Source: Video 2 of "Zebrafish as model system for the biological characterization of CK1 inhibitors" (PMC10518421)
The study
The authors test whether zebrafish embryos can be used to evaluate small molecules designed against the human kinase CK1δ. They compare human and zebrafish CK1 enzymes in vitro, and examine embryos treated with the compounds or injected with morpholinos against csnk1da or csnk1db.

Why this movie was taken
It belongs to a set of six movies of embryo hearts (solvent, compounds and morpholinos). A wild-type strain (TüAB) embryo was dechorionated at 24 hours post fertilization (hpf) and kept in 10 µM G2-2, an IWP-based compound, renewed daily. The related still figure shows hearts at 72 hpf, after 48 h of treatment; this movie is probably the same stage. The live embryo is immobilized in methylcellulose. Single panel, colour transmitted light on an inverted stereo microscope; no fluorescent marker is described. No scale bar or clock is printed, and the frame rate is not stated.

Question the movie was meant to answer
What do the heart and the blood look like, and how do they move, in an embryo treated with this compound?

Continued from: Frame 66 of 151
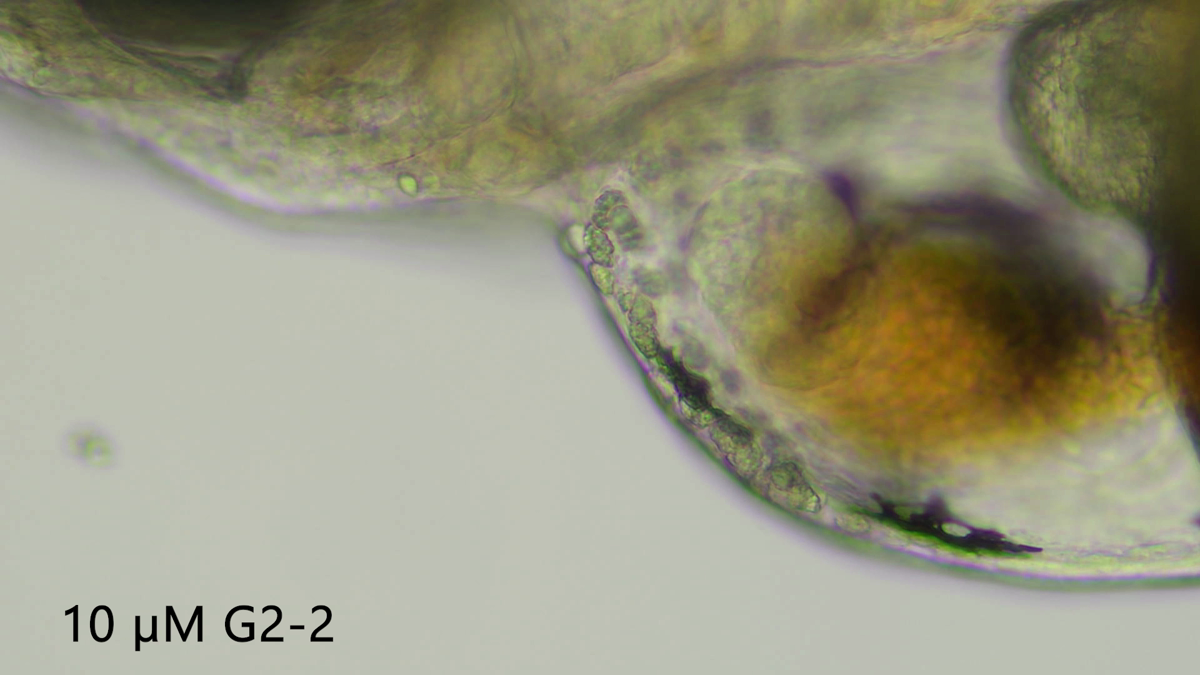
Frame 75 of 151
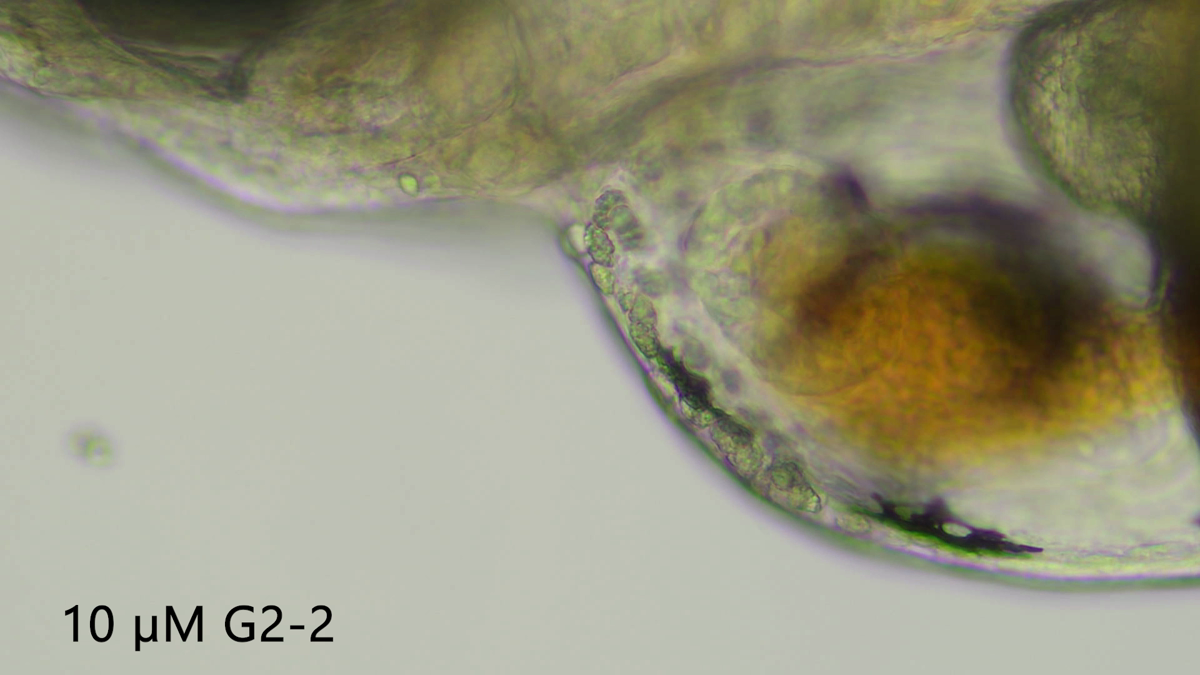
The ventricle stops emptying and begins to refill slowly while both chambers appear relaxed. Its diffuse tint is palest in the first few frames and then gathers gradually into a rounded blood pocket on the dorsal head side, most distinctly by the last frame, as the cobblestoned muscle around it becomes sharper again. The curved rear border also returns over the atrium, as expected if the ventricle is expanding across it, though the chamber turning into focus could contribute.

The atrium does not narrow and the yolk surface is not tugged toward the heart, so this filling is probably passive: blood under pressure in the congested atrium moves forward as ventricular muscle relaxes. Venous blood appears to replace it, because the few red-cell groups at the inflow that can be followed move from the yolk toward the atrium again, after nearly stopping. Blood falling back from the outflow tract could still add to the pocket.

The sequence repeats the pale-to-pocketed change at the movie's opening, about 66 frames earlier, which supports a recurring cycle with a long pause rather than a single twitch. The oedema is unchanged.

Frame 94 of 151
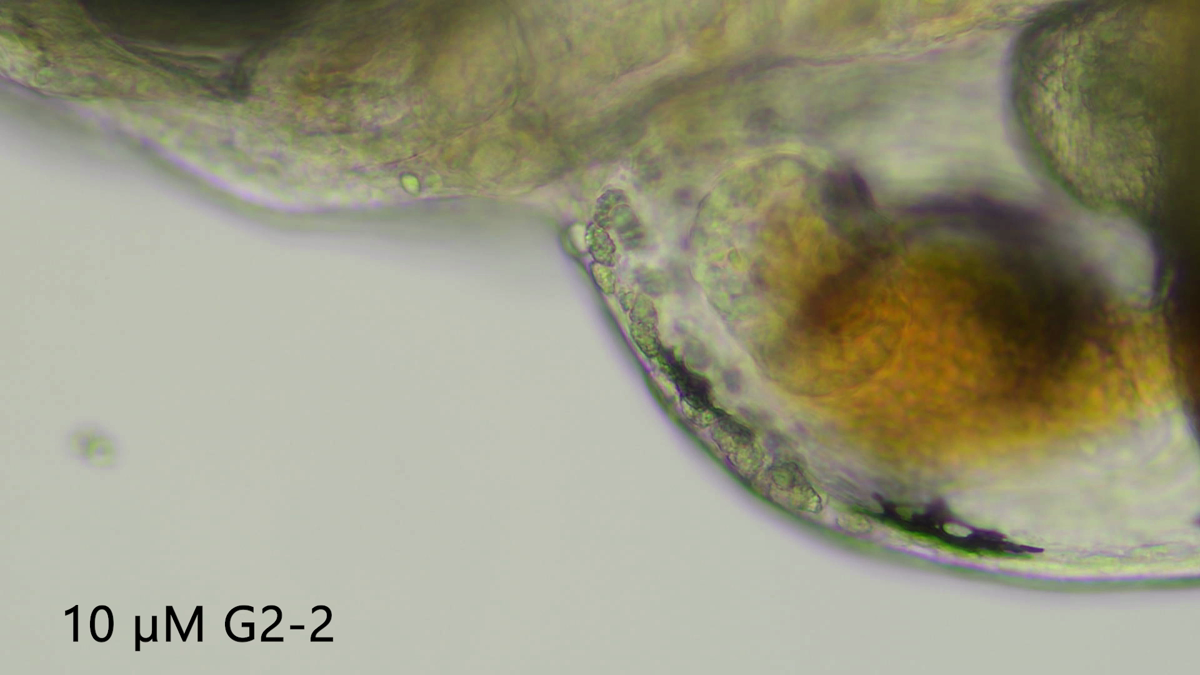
The heart has entered another pause, with the ventricle topping up and then holding its blood. In roughly the first third of the interval, its pocket deepens and spreads dorsally along the inside of the cobblestoned wall. After that the pocket and outer border barely change, as expected when a relaxed chamber reaches near-equal pressure with the congested atrium. Focus or slight rotation could add to the early sharpening.

The rounded rear border over the atrium now outlines a second blood-filled part of the ventricle, joined to the head-side pocket around the dark inner bend. This supports the earlier correction that some seemingly atrial blood is ventricular.

Red cells inside both chambers change their grain from frame to frame without a clear net direction, so they are probably jostling rather than clotted. The atrium does not squeeze. The plateau matches the one before the last beat, which makes a slow, repeating rhythm more likely, although a second atrial contraction has yet to be seen.

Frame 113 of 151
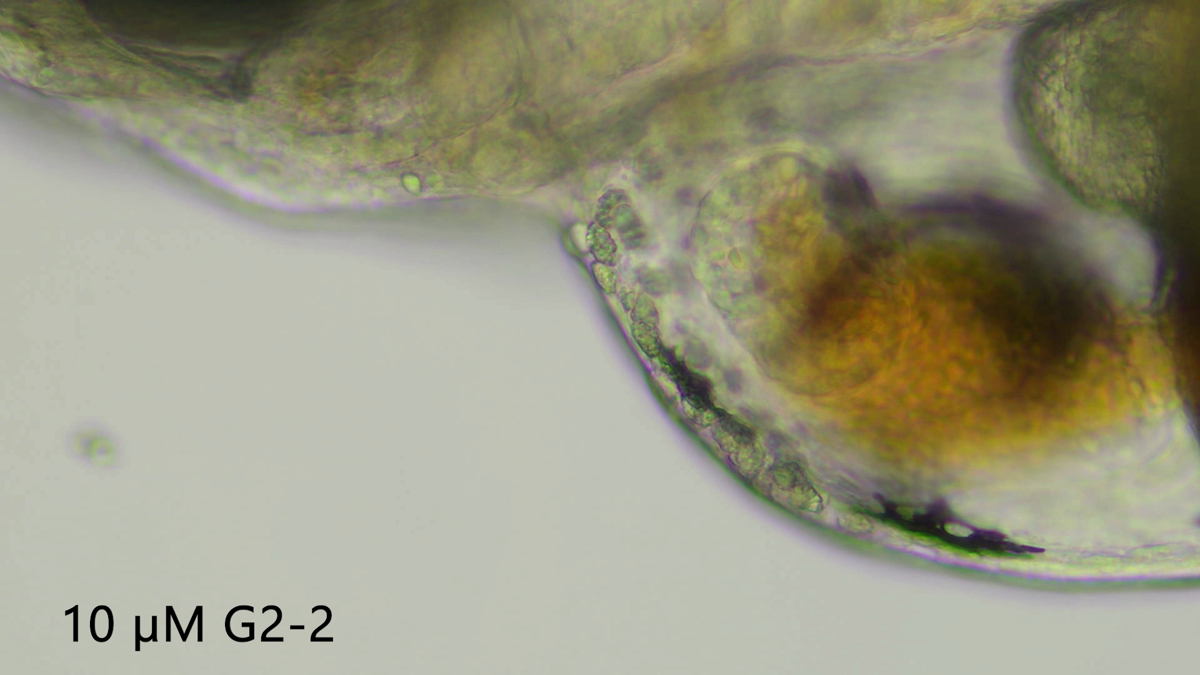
The heart stays in its pause: both chambers remain relaxed and blood-filled, with no atrial squeeze, no tug on the yolk surface and almost no change in the ventricle's cobblestoned wall or blood pocket. The ventricle has therefore probably finished nearly all its passive filling and is waiting for the next atrial beat.

Inside it, the blood's grain still rearranges slightly, and by the end thin, elongated profiles are clearer in the pocket and near the inner bend. Similar profiles sharpen at the yolk-side inflow. These are probably oval, flattened red cells seen edge-on, resolved because flow has almost stopped. The inflow cells are not advancing: they creep very slowly toward the yolk, a little faster in the last frames, as they did just before the earlier beat. Venous return has therefore stalled late in the pause.

About 60 frames have now passed since the atrium last contracted, without a second contraction. The long interval could reflect slow pacemaker firing or failed spread of excitation into atrial muscle; these frames cannot separate them.

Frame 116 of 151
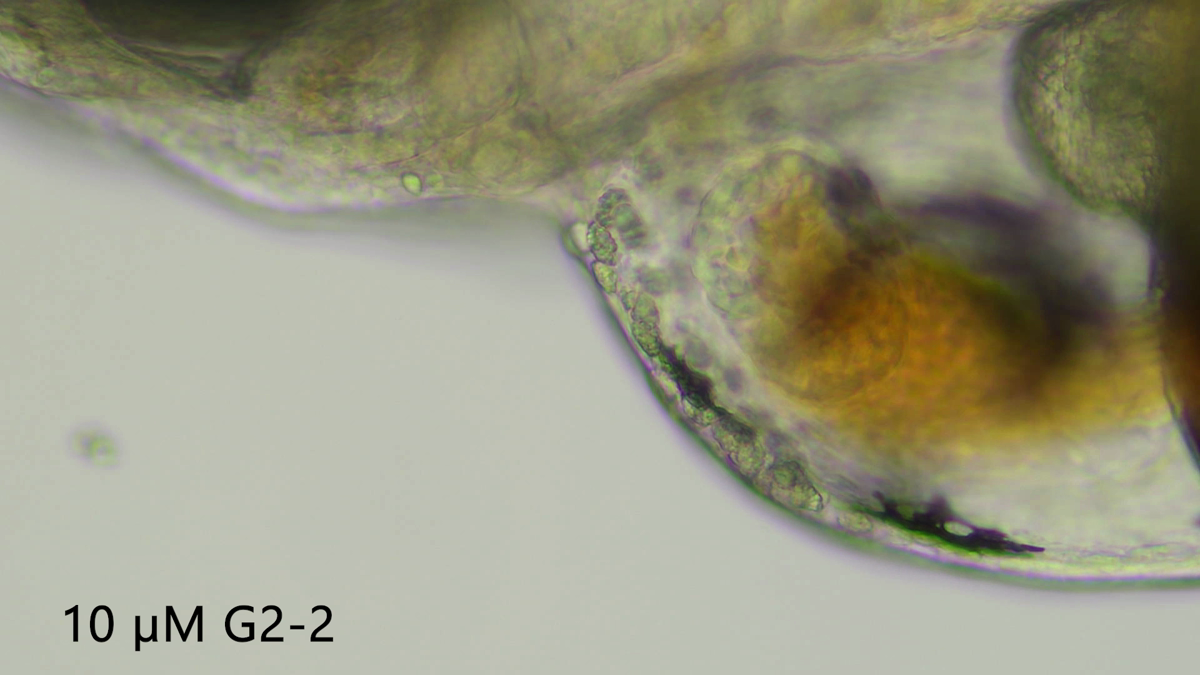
The atrium fires again, the second contraction that earlier notes were waiting for. For two frames the chambers stay quiet, but red cells at the yolk-side inflow, still separate and elongated, already shift toward the yolk. In the last frame those profiles smear into streaks along the channel, the yolk surface jerks toward the heart, and the atrium's dorsal blood edge drops inward, leaving paler space beneath the dark band above it. The ventricle's pocket widens slightly while its cobblestoned wall barely changes, so the atrium again leads and some blood probably goes forward.

This repeats the earlier onset about 66 frames later, the same interval as between the ventricular refills. A slow but organised rhythm, probably driven by a pacemaker near the inflow, therefore fits better than sporadic twitches, though two beats cannot prove regularity. The solvent-treated heart in the companion movie beats about every 11 frames, so if the frame rates match, this heart runs at roughly one sixth of that rate. The streaks themselves cannot be followed, but the backward shift just before them makes backflow toward the yolk likely.

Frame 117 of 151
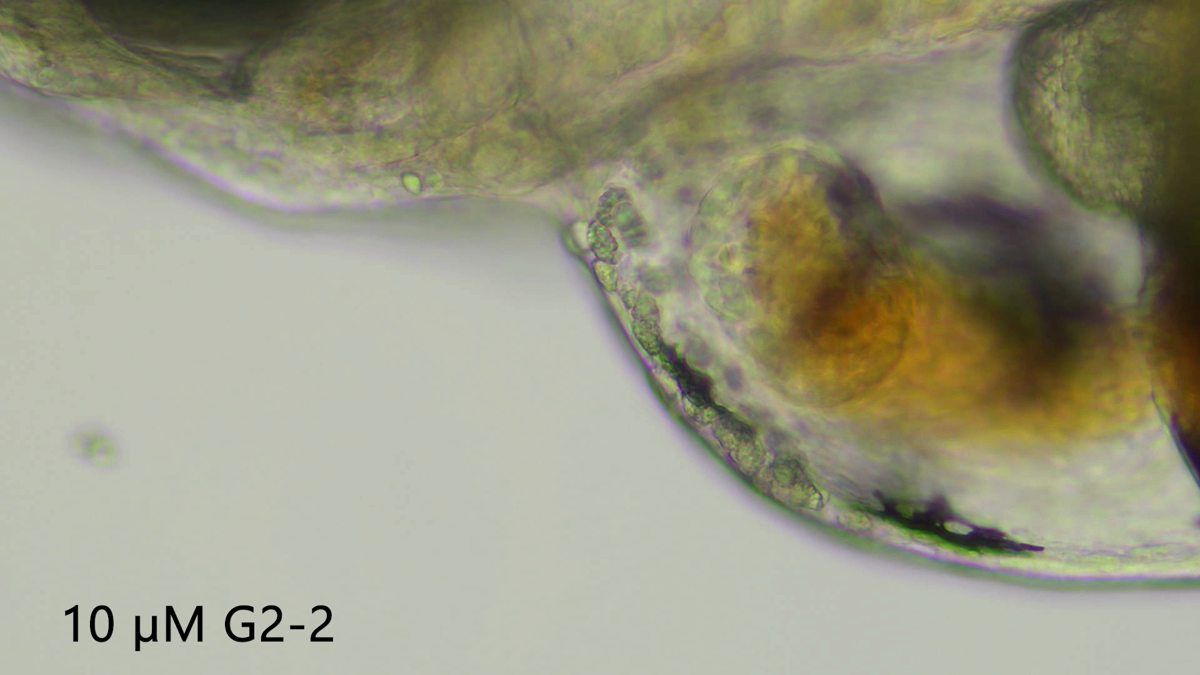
The atrium reaches the full squeeze that began one frame ago. Its blood-filled body slims to a band leading to the yolk as the dorsal edge drops further and the ventral edge beside the ventricle draws up. The remaining atrial blood also looks paler, so light probably crosses a thinner layer of red cells: the chamber is losing volume, not just shifting. The shortening muscle pulls the yolk surface further toward the heart.

The ventricle's rounded rear border sharpens around darker blood, and its head-side part looks slightly broader. Atrial blood has therefore probably been pushed forward, although the retreating atrium also uncovers this border. The inflow still holds blood and its streaks become less distinct, so some backflow toward the yolk remains possible.

This closely repeats the first atrial squeeze, again about 66 frames later, and strengthens the case for a slow, coordinated beat under G2-2. Ventricular contraction has not yet followed.

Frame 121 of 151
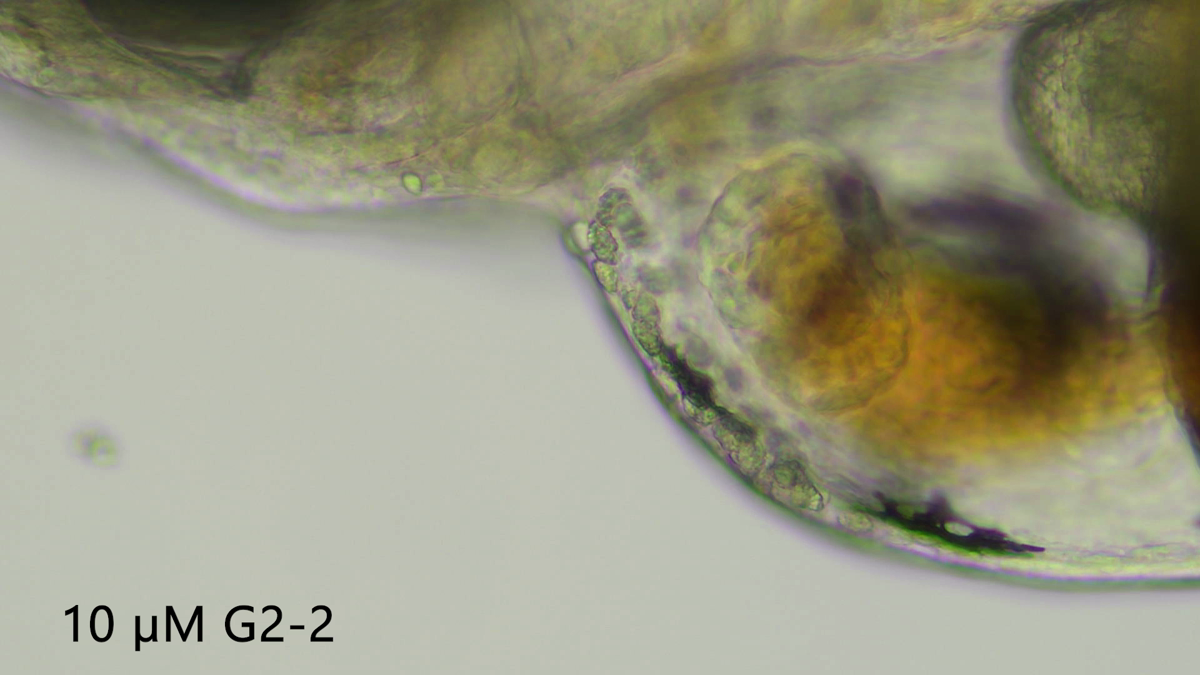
The beat again passes from atrium to ventricle, the second time this order appears. The atrium holds its tightest squeeze for the first frame and then refills fast, swelling ventrally and dorsally as the yolk surface springs back. The ventricle stays full on the head side for three frames, its pocket broad and grainy with red cells. Only in the last frame does that pocket start to shrink while the cobblestoned muscle outside it thickens. The part beside the atrium becomes compact earlier, which could be the inlet end contracting first or simply the withdrawal of overlapping atrial blood. Each atrial beat seen so far is therefore followed by a ventricular one after about five frames, so atrioventricular conduction holds at 1:1 across the two beats, and the slowness lies in the pacemaker or its spread into the atrium rather than in dropped ventricular beats.

Inflow red cells appear grainy, then smear, so flow probably pauses and then resumes as the atrium expands. Venous refilling fits best while the ventricle is still full; the outflow tract is still unresolved. A fine curved line inside the atrium late on may be a wall fold.

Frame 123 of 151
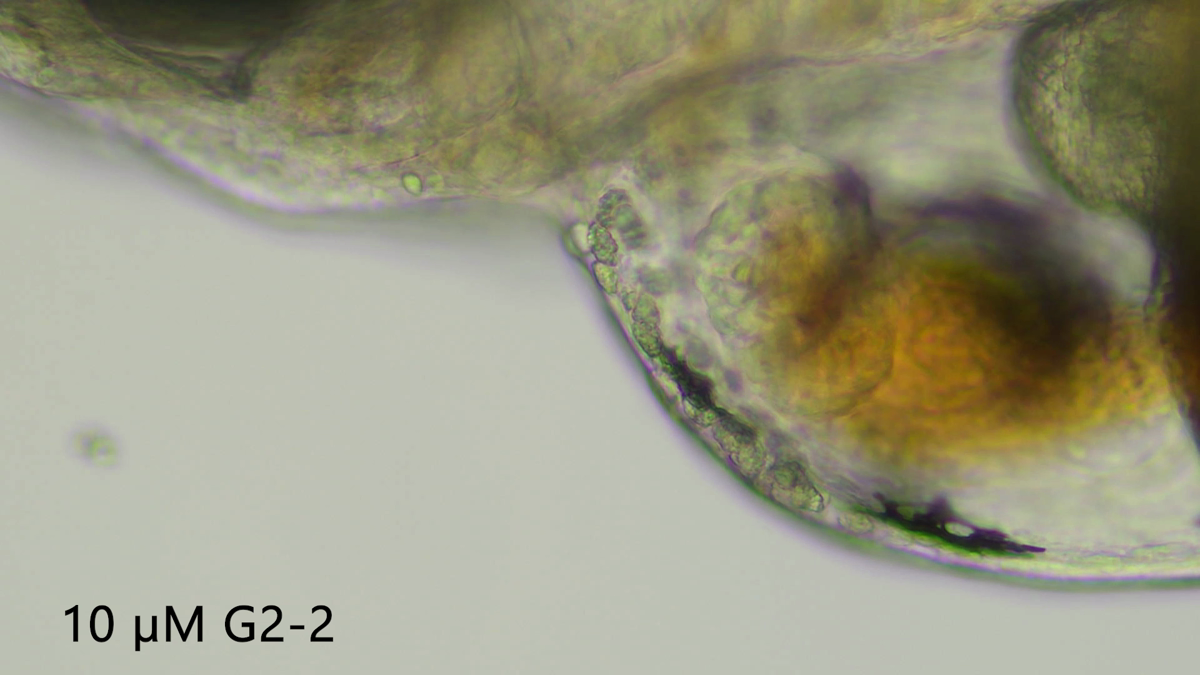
The ventricle now empties at its fastest for the second time. Over both frames its dorsal edge sinks, its head-side blood pocket shrinks and pales beside the inner bend, and the cobblestoned muscle takes up more of the chamber. The rear border also draws slightly toward the head, so the lumen is closing from several sides, with blood still left to expel. This stage falls about 66 frames after the same stage of the first beat, so atrial onset, conduction and ventricular shortening all repeat with similar timing despite the long pauses.

The atrium rounds up dorsally next to the ventricle as the latter loses blood, while the yolk surface eases back and inflow red cells turn from smeared to grainy, so venous filling is probably slowing. Several curved lines now lie inside the atrial blood near the ventricle. They could be wall folds, as guessed earlier, or cells aligned in swirling flow. A regurgitant jet could cause such a swirl, but so could venous blood entering the expanding atrium, and forward ejection remains unseen.

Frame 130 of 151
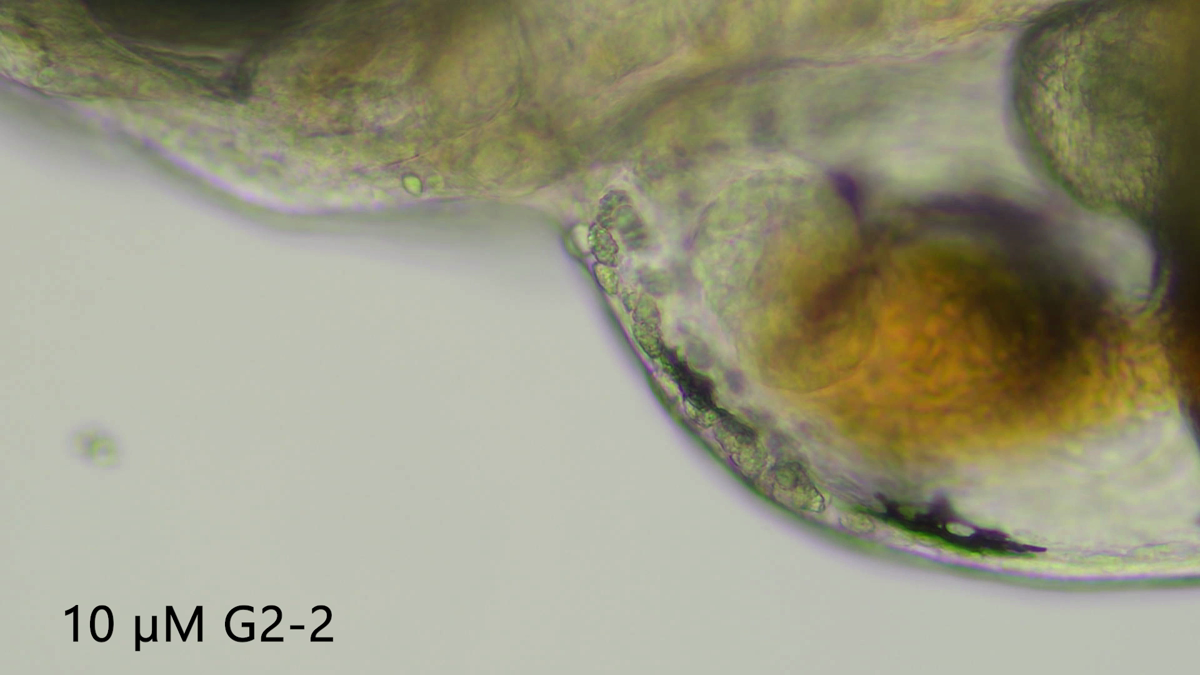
The ventricle carries on with its second squeeze to near its end. Over the first few frames its head-side blood pocket fades to a diffuse tint, and the part beside the atrium pales as its rear border draws toward the head, so most of the concentrated blood leaves while a residue remains. Change then slows but does not reverse, and the cobblestoned wall smooths into a rounded, pale dome. Relaxation is not yet visible, and a turn out of focus could contribute to the smoothing. The same late stage followed the first beat, so the emptying repeats as well as its timing.

The atrium stays broad and full. The curved lines in its blood break up into short, separate profiles, so they were more probably red cells aligned in moving blood than the wall folds I suggested. Cells at the inflow also become distinct and can be followed from the yolk toward the atrium, slowing frame by frame. Venous blood therefore feeds the atrium while the ventricle contracts, as in the first beat. Whether the ventricle ejected forward or back into the atrium is still unresolved.

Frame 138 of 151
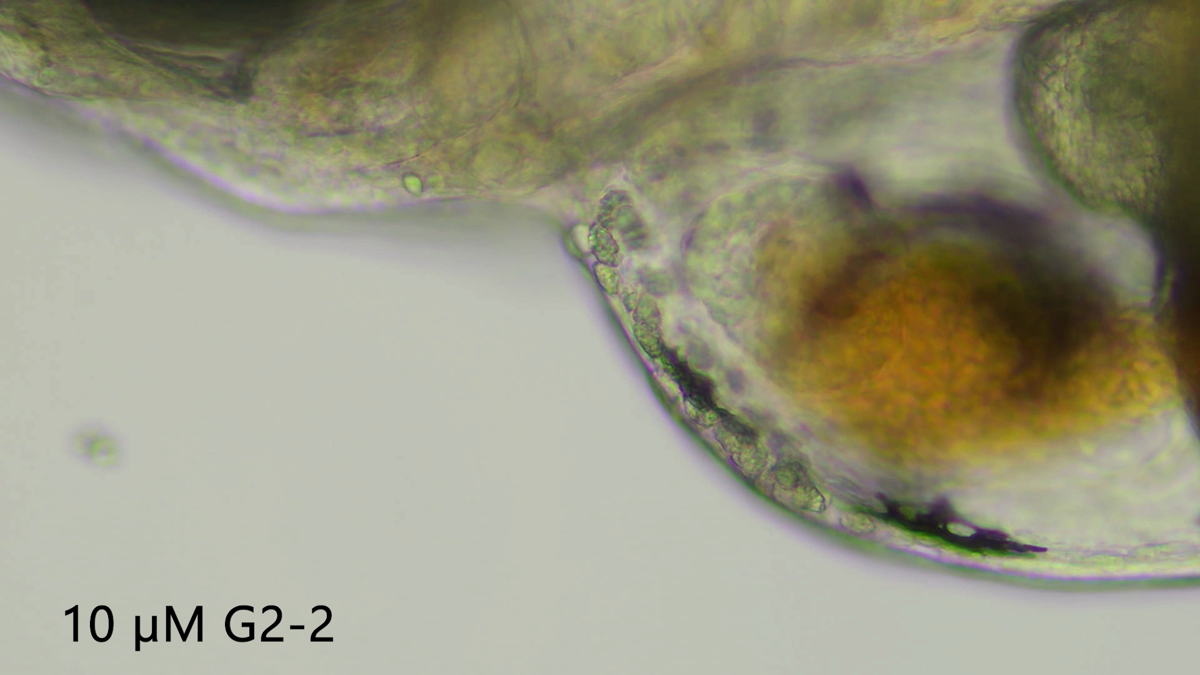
The ventricle passes from the end of its squeeze to the start of its slow refill, at about the point in the cycle where it did so after the first beat, some 66 frames earlier. The diffuse tint on its head side pales a little further in the first few frames, then begins to deepen against the dorsal wall in the last three or four, as the cobblestoned muscle outside it regains some definition. The ventricle's rear border stays faint over the atrium, so refilling is still early; some of the change could be the relaxing chamber rotating back into focus.

The atrium does not squeeze and the yolk surface is not tugged, which again favours passive filling from the congested atrium. The few inflow red cells that can be followed are moving from the yolk toward the atrium, so venous blood probably supplies it, although blood falling back from the outflow tract could add to the ventricular pocket. The curved alignments in the atrial blood have given way to an even, fine grain, so the swirling that accompanied ventricular systole has probably died down.

